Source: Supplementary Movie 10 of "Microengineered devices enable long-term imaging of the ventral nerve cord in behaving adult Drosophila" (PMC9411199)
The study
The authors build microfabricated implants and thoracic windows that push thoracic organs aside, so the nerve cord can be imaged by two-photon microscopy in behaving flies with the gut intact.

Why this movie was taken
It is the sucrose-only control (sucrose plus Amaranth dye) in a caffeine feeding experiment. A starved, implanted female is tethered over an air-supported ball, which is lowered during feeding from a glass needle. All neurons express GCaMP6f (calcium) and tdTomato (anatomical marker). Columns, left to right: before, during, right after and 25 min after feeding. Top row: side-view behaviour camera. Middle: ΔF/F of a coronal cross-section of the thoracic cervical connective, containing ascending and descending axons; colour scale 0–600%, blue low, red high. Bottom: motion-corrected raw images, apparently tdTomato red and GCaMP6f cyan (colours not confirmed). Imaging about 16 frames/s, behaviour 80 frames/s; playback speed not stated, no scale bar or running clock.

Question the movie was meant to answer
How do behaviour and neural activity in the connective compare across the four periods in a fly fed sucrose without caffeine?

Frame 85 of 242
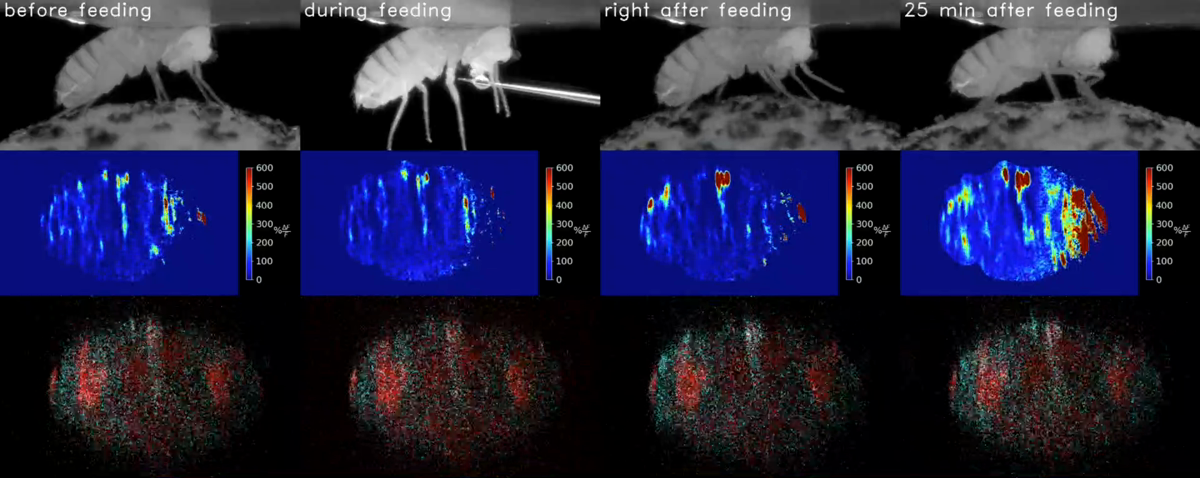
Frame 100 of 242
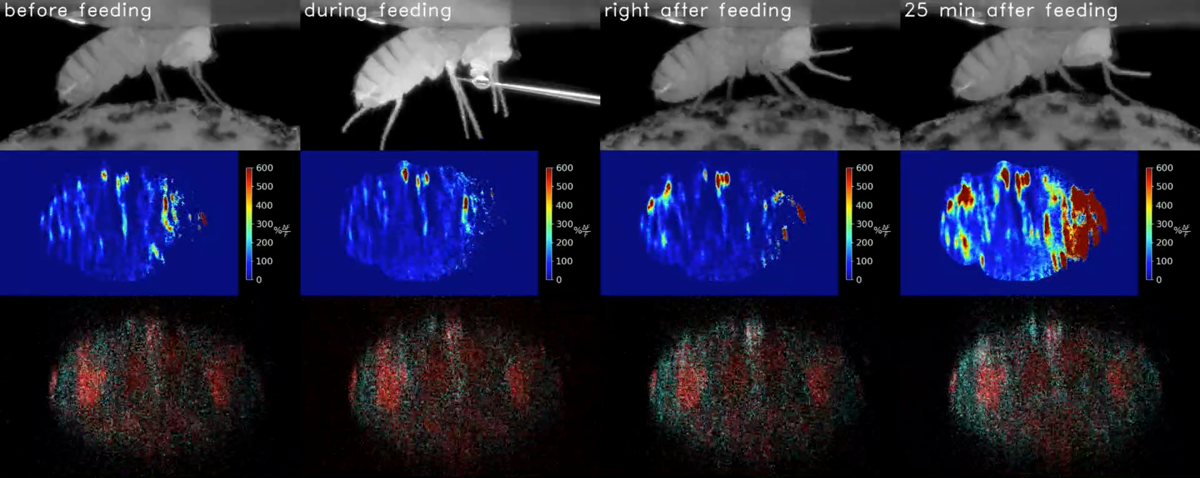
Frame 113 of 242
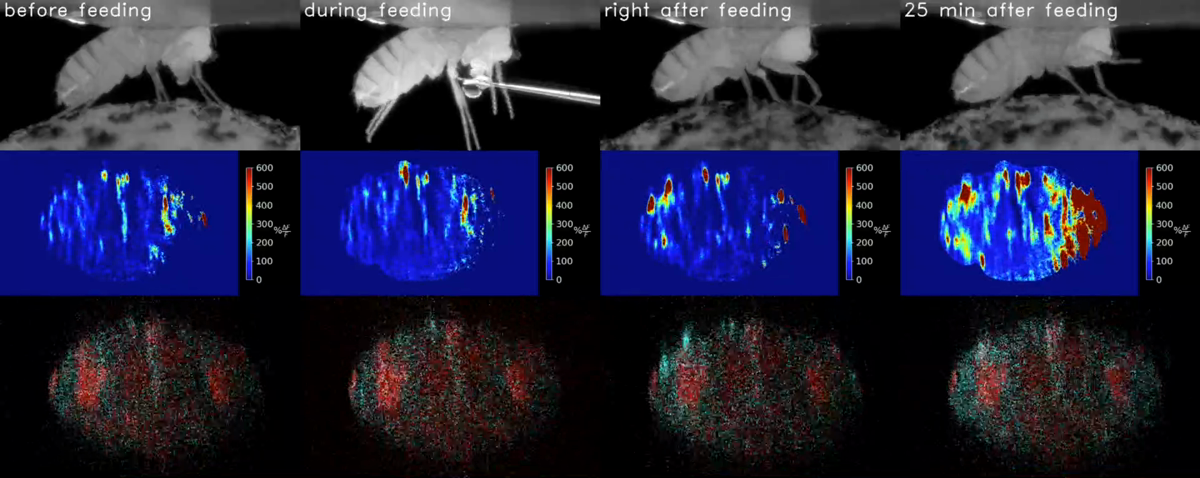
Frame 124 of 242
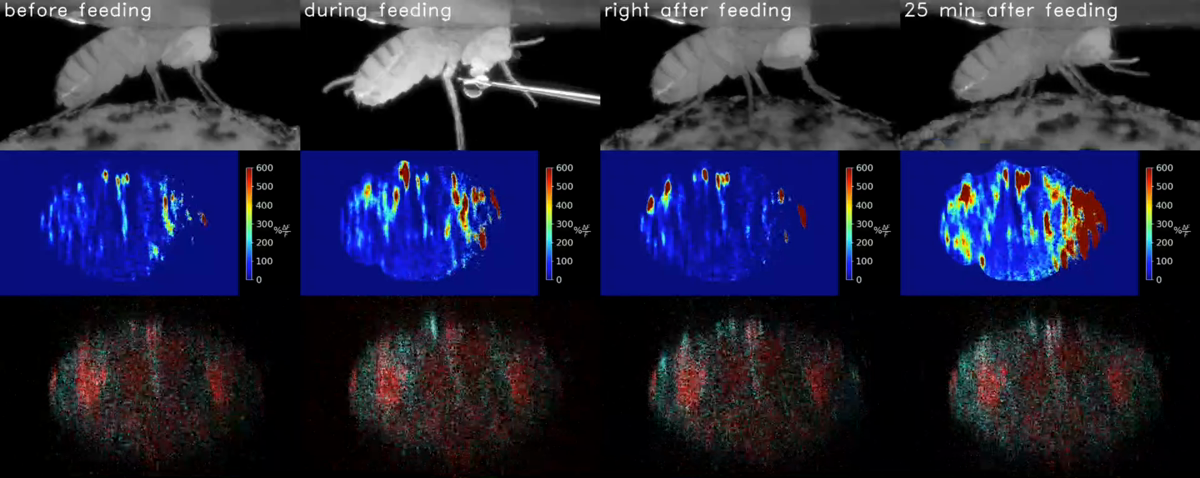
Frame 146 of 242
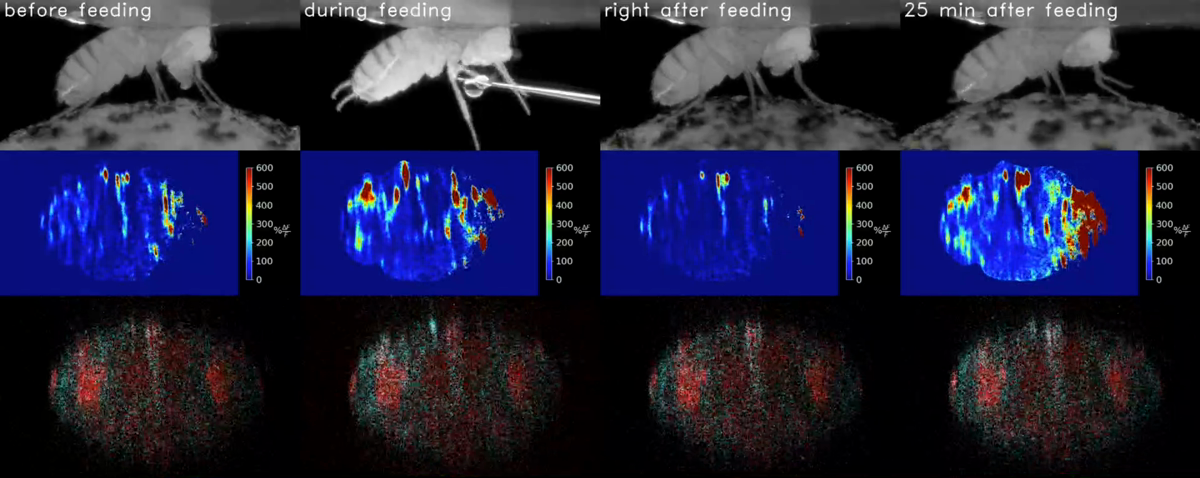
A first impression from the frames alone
In the suspended fly the larger midline bundle dims in both leg-movement bouts and recovers in the pause between them, although it stays saturated during walking before feeding. Frames: the larger bundle is yellow-to-saturated while the legs hang or have only just begun swinging (83-104). It falls to low ΔF/F while the legs thrash (118-155), returns to saturation after they stop (166-200), then falls again as the second bout develops (214-242). The smaller bundle does roughly the reverse, though it is also high at 97-104 and 194-207 while the larger one is still high. My notes described this opposition only right after feeding, at movement onset. Here it lasts through the bouts and repeats. Before feeding (166-242) and at 25 min (97-153) both bundles are high during stepping. Inference: the relation to leg movement may change sign with ground contact, load or motor mode. A posture-hold or load signal, suppression by a flailing command, or a mix of axons within the bundle could each produce this.

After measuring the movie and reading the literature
Midline nerve bundle dims without leg movement too
In one hanging fly a bright midline nerve bundle dimmed three times, twice while the legs waved and once while they hung nearly still, so the clip does not show that the bundle's response to movement reverses when the feet leave the ground.

The neck connective carries axons between brain and nerve cord. Between the two giant fibres sits a bright two-lobed bundle. The first reader saw it dim when a hanging fly waved its legs, although it was bright during walking before feeding, and suggested that its relation to movement may reverse without ground contact.

Two tests that would decide this cannot be run here: raising and lowering the ball repeatedly, and imaging named neurons. The test that could be run, correlation with leg motion, came out against the claim.

The dimming is real. The lobes fall from 169/184% to 125/77% in the first bout and from 304/227% to 189/82% in the second. Raw cyan falls about 14% in bout 1, the red marker about 7%. But of three dips in this clip, two overlap leg bouts; the third, at frames 35-55, comes while the legs hang nearly still and the fly drinks. The bundle is not saturated in the pause and peaks after the legs have started again. The correlation with leg motion is -0.04 (p=0.96), against 0.96 for the whole connective and 0.71 for the neighbour.

Nor do dips need suspension. On the ball, the same fly's bundle dips in both lobes in two of five measured walking bouts, both right after feeding; at 25 min only the left lobe sags.

Evidence the other way must be stated. On the ball the bundle's correlation with movement is positive in nine of nine columns from three flies, significantly in three; suspended, it is -0.04, 0.30 and -0.56. Coupling could be weaker off the ball, though the motion measures differ. In raw signal none of the three suspended flies shows a reversed relation. The -0.56, in Movie 12, comes from one right-hand lobe, which falls with movement even after division by tdTomato (r=-0.71). That lobe gives -0.23 (p=0.59) in the main fly and 0.08 in Movie 11: one of three flies, with homology judged by position and many comparisons made.

The source paper links whole-connective fluctuations to walking and plots a dorsal region only around caffeine waves, where it is out of step with the rest. The nearest known result places rest-encoding descending axons close to the giant fibres; some ascending neurons respond to leg movement only with the ball removed. Both ideas are therefore known in kind.

My reading, at about 65%, is a mixed midline bundle with slow state-like changes, two of whose three dips fell in leg bouts. That cause is inferred, not shown, and concerns this one fly. A reversal with ground contact is not supported. Low interest.

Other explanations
1. Whole-bundle relation reverses with ground contact or load (about 7%). For: positive in 9 of 9 on-ball columns, negative ΔF/F in Movie 12 suspended. Against: raw whole-bundle signal is significantly negative in 0 of 3 suspended flies; dips on the ball in 2 of 5 bouts; a dip with hanging legs; peak during leg movement.
2. A subset of axons (right lobe) is suppressed during off-ball thrashing (about 12%). For: 77 and 82% in the two bouts; Movie 12 r=-0.71 after tdTomato division. Against: after division significant in 1 of 3 flies (main -0.23, p=0.59; Movie 11 0.08); low also at 35-55; Movie 12's right-lobe red falls too (r=-0.82, though its variation is only 2%); many lobes and columns tested without correction.
3. Coupling is weaker, not reversed, off the ball (about 8%). For: on-ball versus suspended correlations above. Against: different motion measures; in the main fly it is also weak on the ball right after feeding (0.43, p=0.38) and at 25 min (0.08, p=0.81). Movie 11's left lobe cyan/red is positive when suspended (r=0.62, p<0.01).
4. Feeding or proboscis signal (about 5%). For: A low at 35-55 while drinking. Against: high at 65-115 with the proboscis still at the drop.
5. Motion or registration artefact as the whole cause (about 3%). For: red in A falls about 7%. Against: cyan falls about 14% and B rises. A partial contribution is likely.

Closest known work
Nearest: PMC9605690 (opened at passages): descending-neuron imaging in the same cross-section; rest-encoding axons 'located medially, close to the giant fibers', speculated to suppress other behaviours or hold posture. Same: midline position, activity at odds with walking, posture idea. Differs: brain-derived axons only, fly on the ball.
PMC10076225 (opened at passages): two silent ascending lines became active in leg movement only with the ball removed. Same: relation to leg movement depends on the ball. Differs: activation, not suppression; named lines. Its Extended Data Fig. 10 was not seen.
PMC6197219 (opened at passages): the connective imaging method; no suspended comparison in the passages read.
PMC10168698 (abstract only): some serotonergic brain neurons inhibited during walking.
PMC11446846 (abstract only): context-specific halting.
Left as new: only the possible suppression of right-lobe midline axons in suspended thrashing, significant in 1 of 3 flies.

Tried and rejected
- Whole-bundle correlation with leg motion, circular-shift tested: raw signal null in 3 of 3 suspended flies. Movie 12's ΔF/F mean gave r=-0.56 (p<0.01), driven by its right lobe (-0.83).
- A first leg-motion measure picked up jitter of the hanging hind legs and gave B r=-0.02 and whole connective -0.02; replaced by thresholded whole-body motion, which recovers both.
- A-B opposition during feeding: r=-0.28, p=0.55; not established. The two rise together before feeding (r=0.80).
- Duplicate-frame check: none.
- A comes close to the 600% ceiling before feeding and at 25 min, so those correlations are compressed.
- Lobe split with tdTomato division weakens the effect in the main fly.
- Matching the smear (about 21 movie frames) to the stated 61-frame window suggests about three imaging frames per movie frame (inference only).

